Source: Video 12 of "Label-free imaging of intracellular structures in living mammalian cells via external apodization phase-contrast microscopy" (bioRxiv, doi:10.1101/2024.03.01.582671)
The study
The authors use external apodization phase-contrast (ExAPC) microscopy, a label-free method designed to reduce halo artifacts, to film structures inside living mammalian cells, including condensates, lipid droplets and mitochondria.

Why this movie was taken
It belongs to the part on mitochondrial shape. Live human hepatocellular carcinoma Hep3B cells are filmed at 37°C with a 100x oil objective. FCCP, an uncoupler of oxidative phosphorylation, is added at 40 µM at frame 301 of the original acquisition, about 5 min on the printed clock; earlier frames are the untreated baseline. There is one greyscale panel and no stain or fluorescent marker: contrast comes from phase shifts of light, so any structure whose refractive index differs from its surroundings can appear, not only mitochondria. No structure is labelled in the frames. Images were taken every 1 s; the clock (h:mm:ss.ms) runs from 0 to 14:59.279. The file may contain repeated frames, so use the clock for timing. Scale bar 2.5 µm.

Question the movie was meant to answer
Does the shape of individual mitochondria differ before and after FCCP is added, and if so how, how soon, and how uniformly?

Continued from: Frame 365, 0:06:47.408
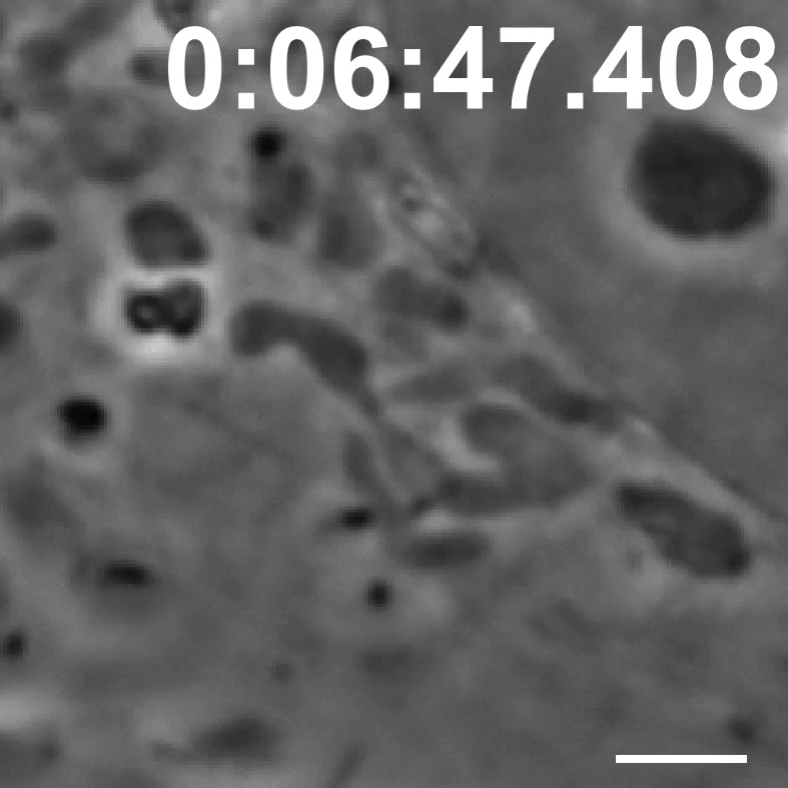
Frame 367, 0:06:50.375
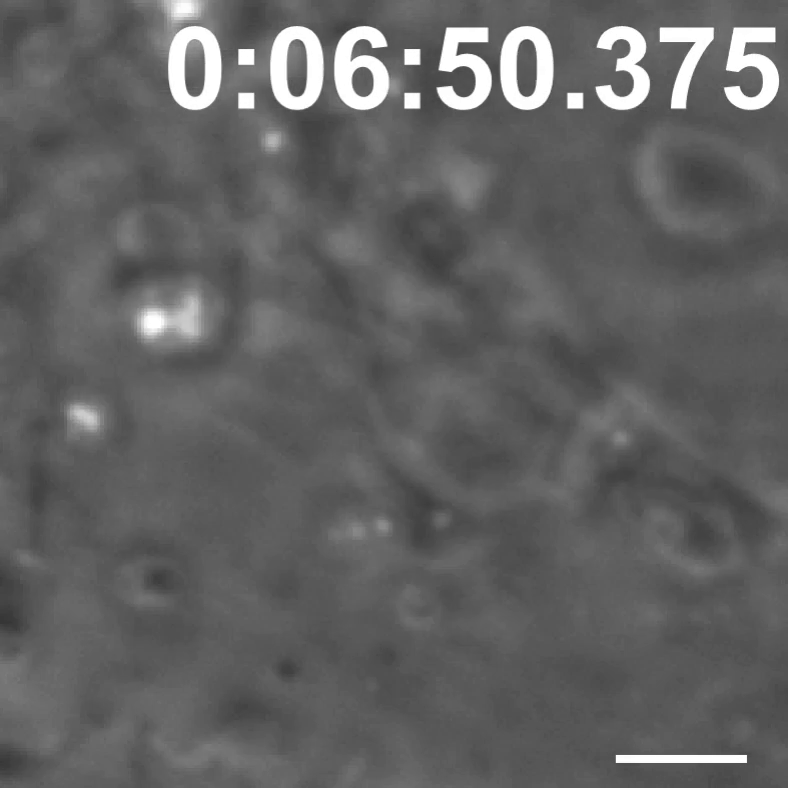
The mitochondria cannot be read at this moment, and nothing here shows that FCCP has dissolved, swollen or broken them. Within 3 s, the looped mitochondrion, the U and the L-shaped tubule all lose their dense outlines. The nucleolus fades to a pale-rimmed shadow and the granules reverse to bright spots at nearly the same places. Uncoupling would not be expected to alter nucleolus, granules and mitochondria together this fast, so the focal plane has probably shifted; a sudden change in cell height is less likely.

The pale rims around the compact mitochondrion and the one at the lower nuclear border are therefore not evidence of rings or diluted matrix. The paired granules beside the compact mitochondrion focus light strongly, which fits high-index lipid droplets, though dense lysosomes remain possible.

The suspected interruptions in the tubules stay unresolved until focus returns, when the same mitochondria must be identified again.

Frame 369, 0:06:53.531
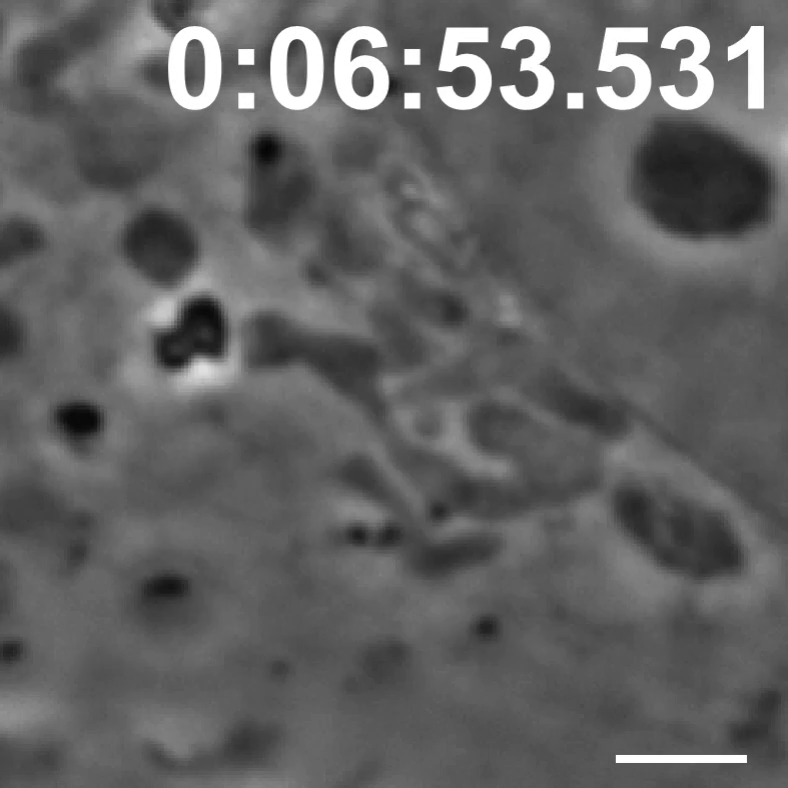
The mitochondria reappear as dense, mostly elongated bodies about 1 min 50 s into FCCP, so their disappearance was a focal shift, not dissolution. The nucleolus, granules and mitochondria all regain contrast within about 3 s, near their former places, which fits refocusing far better than a metabolic reversal.

The looped mitochondrion keeps a thick, shallow arch that tapers without an obvious break through its neck toward the shaft, which weakens the idea that the paling there was fission. The U is still recognisable, but its outer part is broad and pale; swelling, flattening or a slightly different focal plane could explain this. The L's foot remains a separate-looking spindle touching the upright's lower end, so its continuity is unresolved.

The compact mitochondrion is now rounded, and the one at the lower nuclear border is a broad oval with a mottled interior. Early matrix swelling or cristae rearrangement is possible, but both need to persist at steady focus before FCCP can be credited.

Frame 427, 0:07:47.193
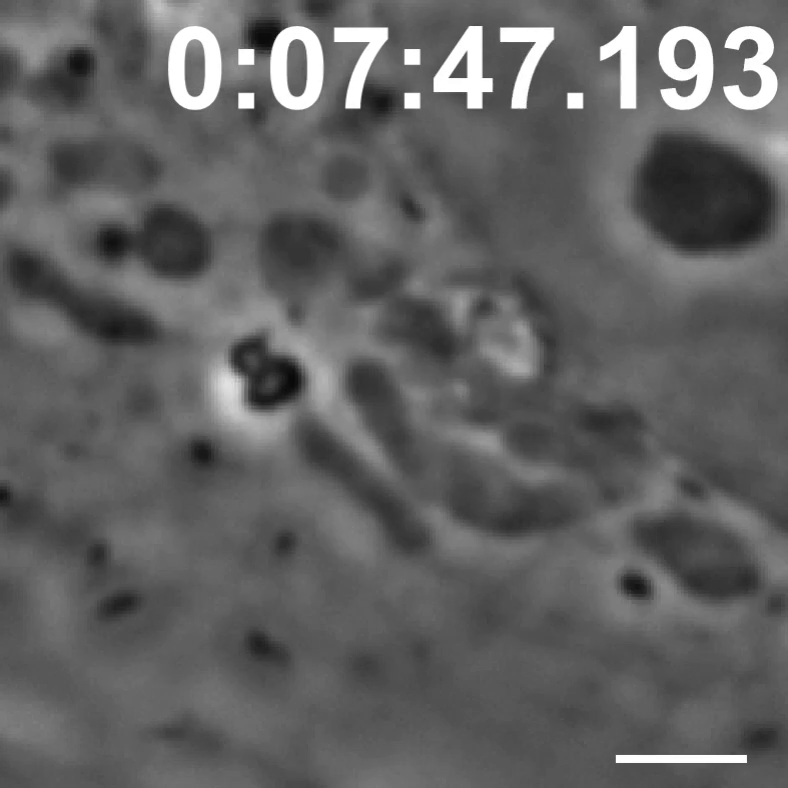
Nearly 2 min 50 s into FCCP at most, rounded and tubular mitochondria coexist, so any response is uneven. The compact one looks indented or partly covered by the paired granules around 7:09, then regains a round outline from about 7:29 and keeps it, close to 1.5 µm across at 7:37 with a paler centre inside a denser rim. The upper oval body also stays broad and rounded, although it blurs. Persistence through movement makes true rounding more likely than an end-on view; matrix swelling or loss of tubular support after uncoupling could explain it, but baseline rounding was similar.

The L straightens into a separate rod, apparently including its detached-looking foot by 7:29, which weakens the earlier fission reading. The looped mitochondrion loses its arch, leaving a short limb apparently continuous with the U. The U briefly encloses a pale lumen at 7:37, then opens into a thick curve, so that ring did not last.

The long tubule has been mostly outside the view since about 6:50. A slender, bent tubule slides in from the same side from 7:31 and lies beside the compact mitochondrion by 7:47, probably the same one but not followed throughout.

A bright, mottled body enlarges beside the nucleus, probably a low-index vacuole rather than a mitochondrion.

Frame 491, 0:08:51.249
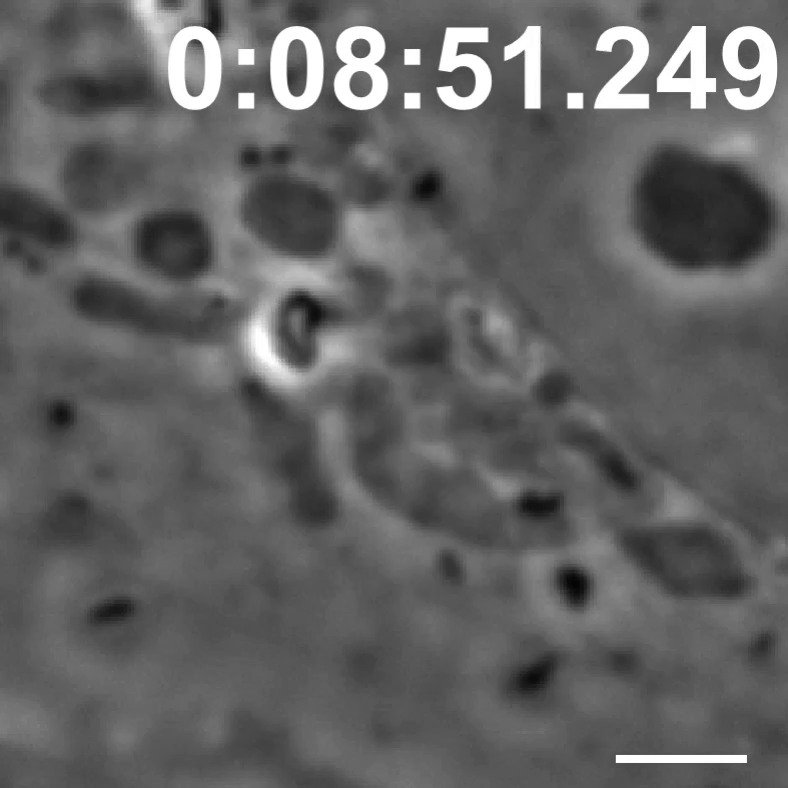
Nearly 4 min into FCCP at most, several mitochondria are rounder and thicker, yet true tubules remain, so the response is still uneven. The compact mitochondrion stays round throughout, at about 1.4 µm. It keeps the paler centre and denser rim it already had at 7:37, without paling further. A stalk below it at 8:41 is gone by 8:51, so it was probably a passing granule. The mitochondrion at the lower nuclear border also has a dense rim and paler centre from about 8:29. A flattened or dished body, matrix swelling or cristae rearrangement after uncoupling could explain both, but phase contrast can also pale the centre of a thick body.

The upper oval narrows and fades at 8:19–8:29, then returns broad, about 1.7 µm wide by 8:51 against about 1 µm before FCCP; tilt or focus affects its shape. The U and its short limb form one broad, pale curve, supporting continuity and perhaps swelling. The separate rod shortens and thickens from about 8:35, though it is also blurrier, while the long tubule remains a rod nearly 3 µm long.

The body beside the nucleus breaks into smaller patches, making my single-vacuole reading less secure.

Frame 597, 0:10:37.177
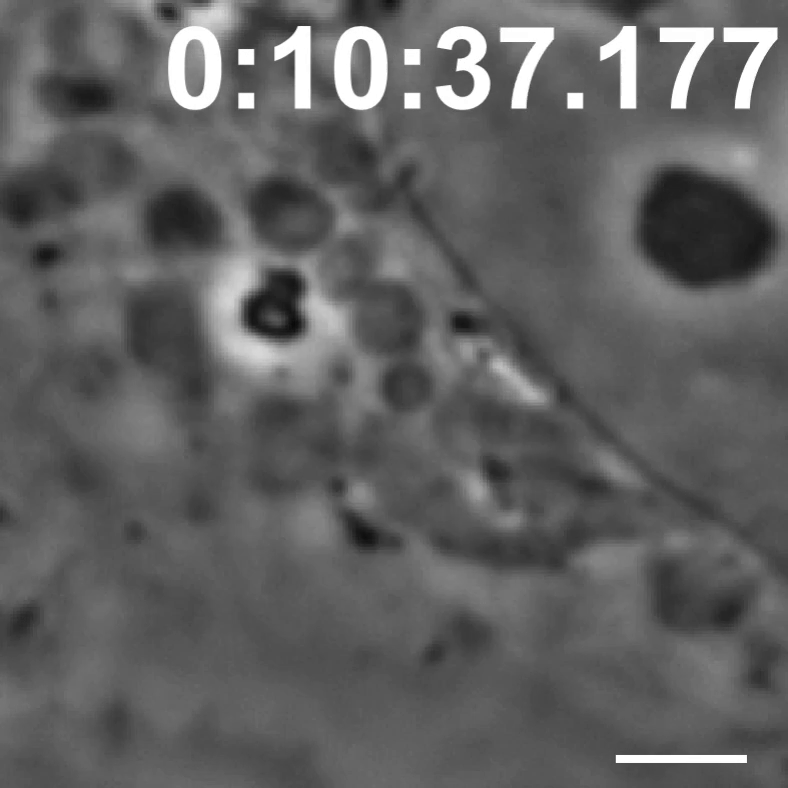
The response to FCCP now reaches two mitochondria that had stayed tubular, about 3.5 to 4 min after addition. The separate rod becomes tadpole-shaped between 8:59 and 9:09: one end balloons into a round, pale-centred head about 1.4 µm across while the other stays a slender tail. The paired granules' halo then hides the head, but from about 10:01 a round body with a dense rim and pale centre, nearly 2 µm across by 10:25, lies in the same place, probably the same mitochondrion. The long tubule, nearly 3 µm long at 8:51, is partly hidden by the granules, then emerges by 9:15 as an oval about 2.3 by 1.4 µm. It remains oval through 10:29, with a pale centre, then blurs.

Neither change shows a fragment breaking off. In mouse and HeLa cells, another uncoupler, CCCP, makes tubules expand locally and shorten within minutes without fission, and without typical matrix swelling (PMC5762872). Collapse of tubular support could therefore explain both; swelling is possible too, and turning alone would not widen them so much.

The compact mitochondrion stays round; its tapered end at 9:09 was an adjoining granule. The upper oval becomes nearly circular. Several round bodies of about 1 µm are clear near the nucleus by 9:15, perhaps fragments, though no division is visible. The U merges into the edge of a larger oval territory enclosing granules. A rod farther from the nucleus persists to 9:45, so rounding remains staggered.

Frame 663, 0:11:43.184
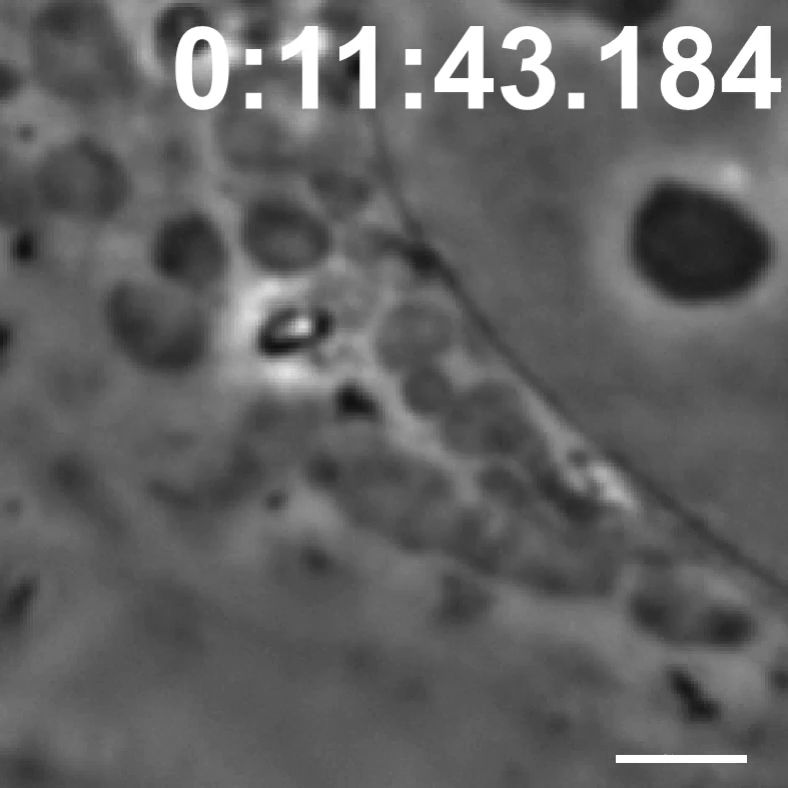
About 5.5 to 6.5 min into FCCP, rounding looks sustained and widespread, though still unequal. The former long tubule, blurred at 10:37, sharpens by 10:59 into a broad rounded body. By 11:21 it is kidney-shaped, nearly 2 µm across, and lies against the still-round compact mitochondrion. Keeping this breadth as it turns argues against a tubule merely seen at a tilt, and its dent recalls the indented spheroids that CCCP produces in mouse and HeLa cells (PMC5762872). The rim-and-pale-centre body below the paired granules also persists, so it could be dished too. The upper oval stays broad, and another disc of about 1.7 µm becomes distinct farther from the nucleus.

The upper mitochondrion and former tubule are much paler than mitochondria were before FCCP, while the nucleolus keeps its contrast. Water diluting the matrix would do this, but so would a flatter, thinner body. The compact one is still quite dense and about 1.3 µm across, so not every rounded mitochondrion has enlarged.

The large oval territory keeps a smooth edge until about 11:33, then looks like packed, rounded lobes. Fragmentation is possible, but no division is seen, and separate bodies may simply have come into focus. The mitochondrion at the lower nuclear border lengthens into two dense lobes with a paler middle, a possible constriction or just turning.

The paired granules become one bright-centred ring, probably by turning or shifting axially. Small granules still move, so transport has not stopped.

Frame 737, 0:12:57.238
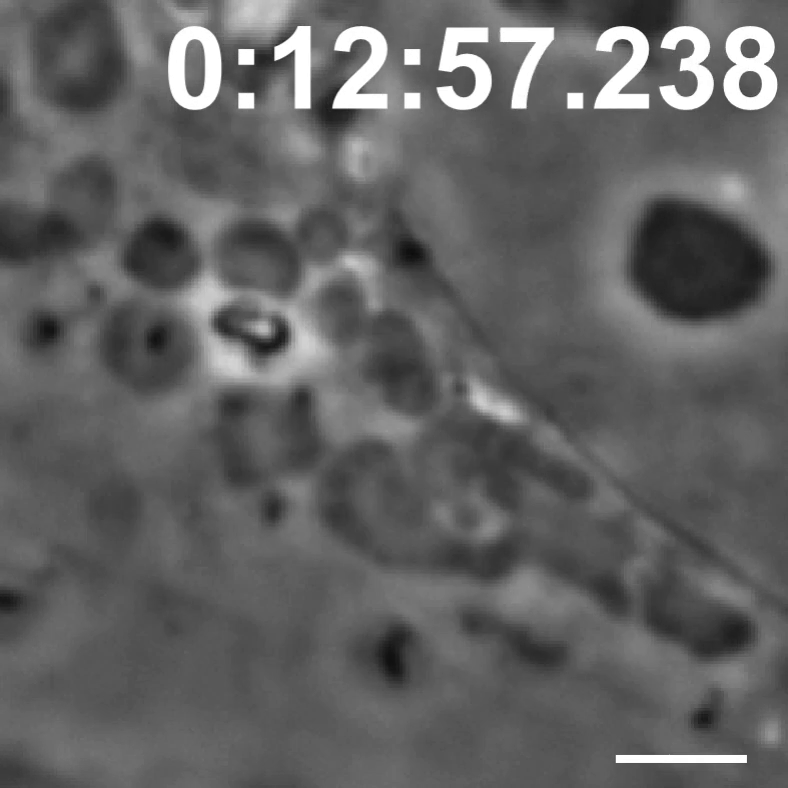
About 8 min into FCCP, the rounded mitochondria look settled rather than reverting to tubules. The compact one (about 1.3 µm) and the upper one stay round as neighbours shift around them. The former long tubule flattens to an oval at 12:09–12:21, then is a disc about 1.7 µm wide by 12:57, so it is still soft and pushed about. Its central dark dot is probably the granule that had been moving along its edge, not a matrix deposit.

The mitochondrion at the lower nuclear border goes from two lobes to one broad body by 11:55 and ends as a single capsule, so its possible constriction at 11:43 was probably turning. The large oval territory resolves into a thick curve around a pale, granule-containing interior, favouring a broad, bent mitochondrion over my packed-fragments reading, though closely apposed bodies remain possible.

The pale-centred body below the paired granules, probably the former separate rod, changes profile repeatedly: a ring at about 12:01, a wedge by 12:07, an open C near 12:49 and two dense sides by 12:57. A fixed ring would not look so different within seconds, so a soft cup or dished body turning is more likely, though passing granules also alter its outline. A rod beside the nucleus persists, so the response is still not uniform.

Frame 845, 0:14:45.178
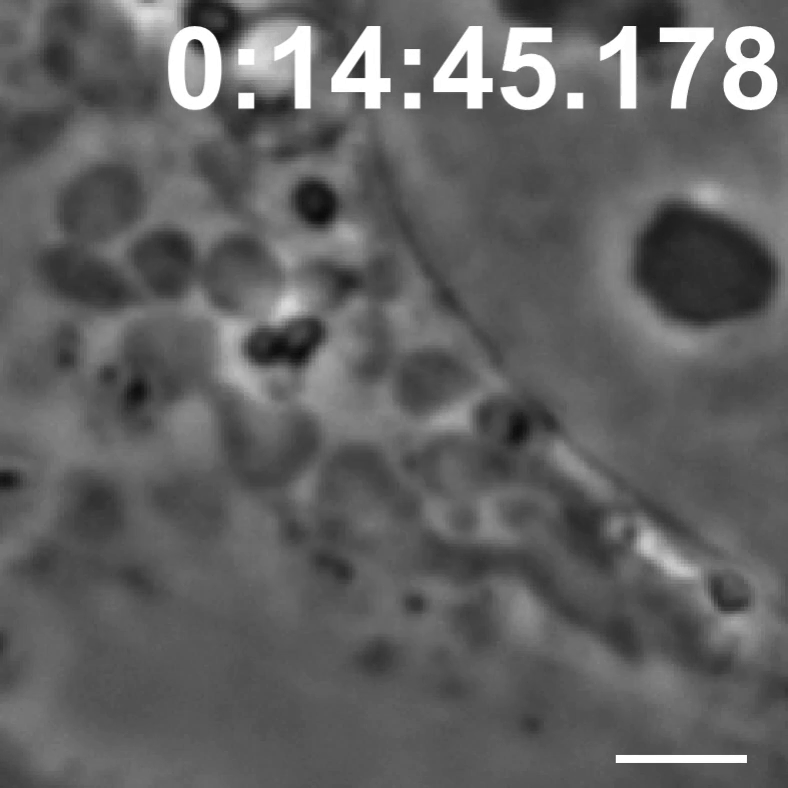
More than 9 minutes into FCCP, the mitochondria remain mostly rounded, with no lasting recovery. The compact and upper ones stay round throughout. The upper one's lower half brightens at 13:51 and 14:27 beside the bright-edged granules, so this need not be internal dilution. The former long tubule keeps its dark dot at or near its edge until about 13:35, when the dot moves clear, confirming a separate granule. Within the next 2 s a slender body nearly 3 µm long and about 0.9 µm wide replaces the broad one; it is broad again by about 14:01. The rounded mitochondrion may have been stretched or turned toward edge-on, or another tubule may have slid across, so its roundness is not rigid.

The body below the granules gains a slender limb at its upper side from about 13:05, fills in, and ends cup-like, so a fixed ring is unlikely. The bright-centred ring resolves into clustered granules by 14:09. A dense sphere near the nucleus, probably a lipid droplet, is clear from about 13:45. The thick curved mitochondrion and elongated forms near the nucleus persist, though blurred, so rounding is incomplete.

Overall, baseline curling reversed within seconds to tens of seconds, whereas rounding after FCCP became convincing at about 4 minutes and mostly lasted. Lost tubular support, matrix swelling or both could explain it; fission was not seen, and without a vehicle control, light or handling stress may contribute.

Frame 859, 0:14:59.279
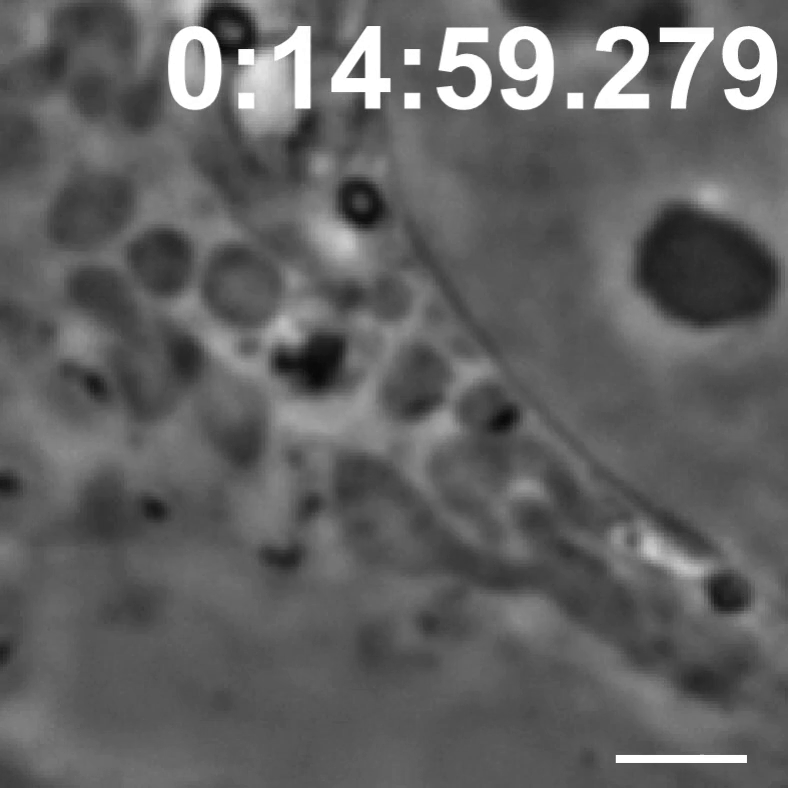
The rounded mitochondria persist as the movie ends, 9 to 10 minutes into FCCP, but they are still soft and mobile. The compact one keeps its outline at about 1.2 µm, no wider than before FCCP, so it has rounded without lasting enlargement, whereas the upper one remains about 1.5 µm wide, broader than at baseline. The upper one's bright lower half evens out as the granule cluster shifts, supporting stray light from the granules over local dilution of the matrix.

The cup-like body below the granules loses its hollow by about 14:53 and becomes a teardrop, so the cup was probably a bend or a view from one side. The broad former tubule looks creased and has a dense spot at its edge, probably a fold or a granule. The thick curved mitochondrion shows a broad head apparently continuous with a long tapering limb, favouring local widening without complete fragmentation, though overlap remains possible.

The dense sphere moves nearly 1 µm toward the nucleus, mostly after 14:53, so the cytoplasm is not frozen. Neither recovery nor clear fission is visible, and the rounding remains uneven.

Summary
Mitochondrial shape reflects membrane voltage, water balance, fusion and fission, and pulling by the cytoskeleton. In this Hep3B cell, untreated mitochondria (0:00–5:00) were mostly tubes, rods and beans. They bent, touched and parted constantly: a ring opened into a hook by 0:28, and another closed by about 3:14 and opened by 4:26, so rings need not be lasting forms. FCCP, which carries protons back across the inner membrane, went in during a filming gap from 5:00 to 5:43; voltage was not measured. At 6:47 tubules still dominated. The compact mitochondrion stayed round from 7:29, and the upper one was broad by 8:51. Two tubules then changed almost together: a rod ballooned at one end at 8:59–9:09, and the long tubule became an oval by 9:15. Rounded, often pale bodies mostly persisted to 14:59. Loss of tubular support, matrix swelling or both could do this. In mouse and HeLa cells, CCCP rounds tubules within minutes without fission or typical matrix swelling (PMC5762872). No clear division was seen here. The near-total loss of contrast at 6:50 was a focal shift.

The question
Partly. Individual mitochondria did differ after FCCP: reversible bending and curling gave way to mostly lasting rounding. Compare 0:00 and 3:02 with 9:15 and 14:59. It was hinted at from 7:29 (about 2 to 2.5 min after addition) and convincing at 3.5 to 4 min; a single tubule could round within about half a minute. It was uneven: the upper mitochondrion widened from about 1 to 1.7 µm, the compact one rounded but ended no wider than before (about 1.2 µm), and the thick curved one kept a tapering limb. A slender profile briefly replaced the former long tubule at 13:39–13:45. Focus changes, crossing organelles, the filming gap and the long tubule's absence from view around 7:00 limit identification, and some bodies were compact before treatment. One cell region without a vehicle control cannot separate FCCP from light or handling stress.

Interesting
1. Untreated tubules curled into apparent rings and reopened within tens of seconds (0:20–0:28, 4:18–4:26). Bending or transient self-contact is likely (fairly sure); fusion is uncertain. Fast volumetric imaging with a photoactivatable matrix marker would show whether the ends share contents.

2. After FCCP one tubule grew a round, pale-centred head while its tail stayed slender (8:59–9:09), and the thick curved mitochondrion ended with a broad head and long limb (14:59). In the study's U-2 OS movie, a broad body with thin limbs likewise stands where a thin tubule had been, in the first frames after FCCP. Support may fail locally and the widening spread as the tail shortens. Confidence is moderate, because overlap could mimic continuity. Membrane and matrix markers with voltage imaging, then correlative electron microscopy, would tell a dished body from a swollen one.

3. Small granules kept moving late in FCCP; a dense sphere, probably a lipid droplet, travelled nearly 1 µm after 14:45. Glycolytic ATP might still support transport, but passive drift is possible, so confidence is low. Droplet and lysosome dyes, ATP sensors, glycolysis inhibition and nocodazole would separate these.

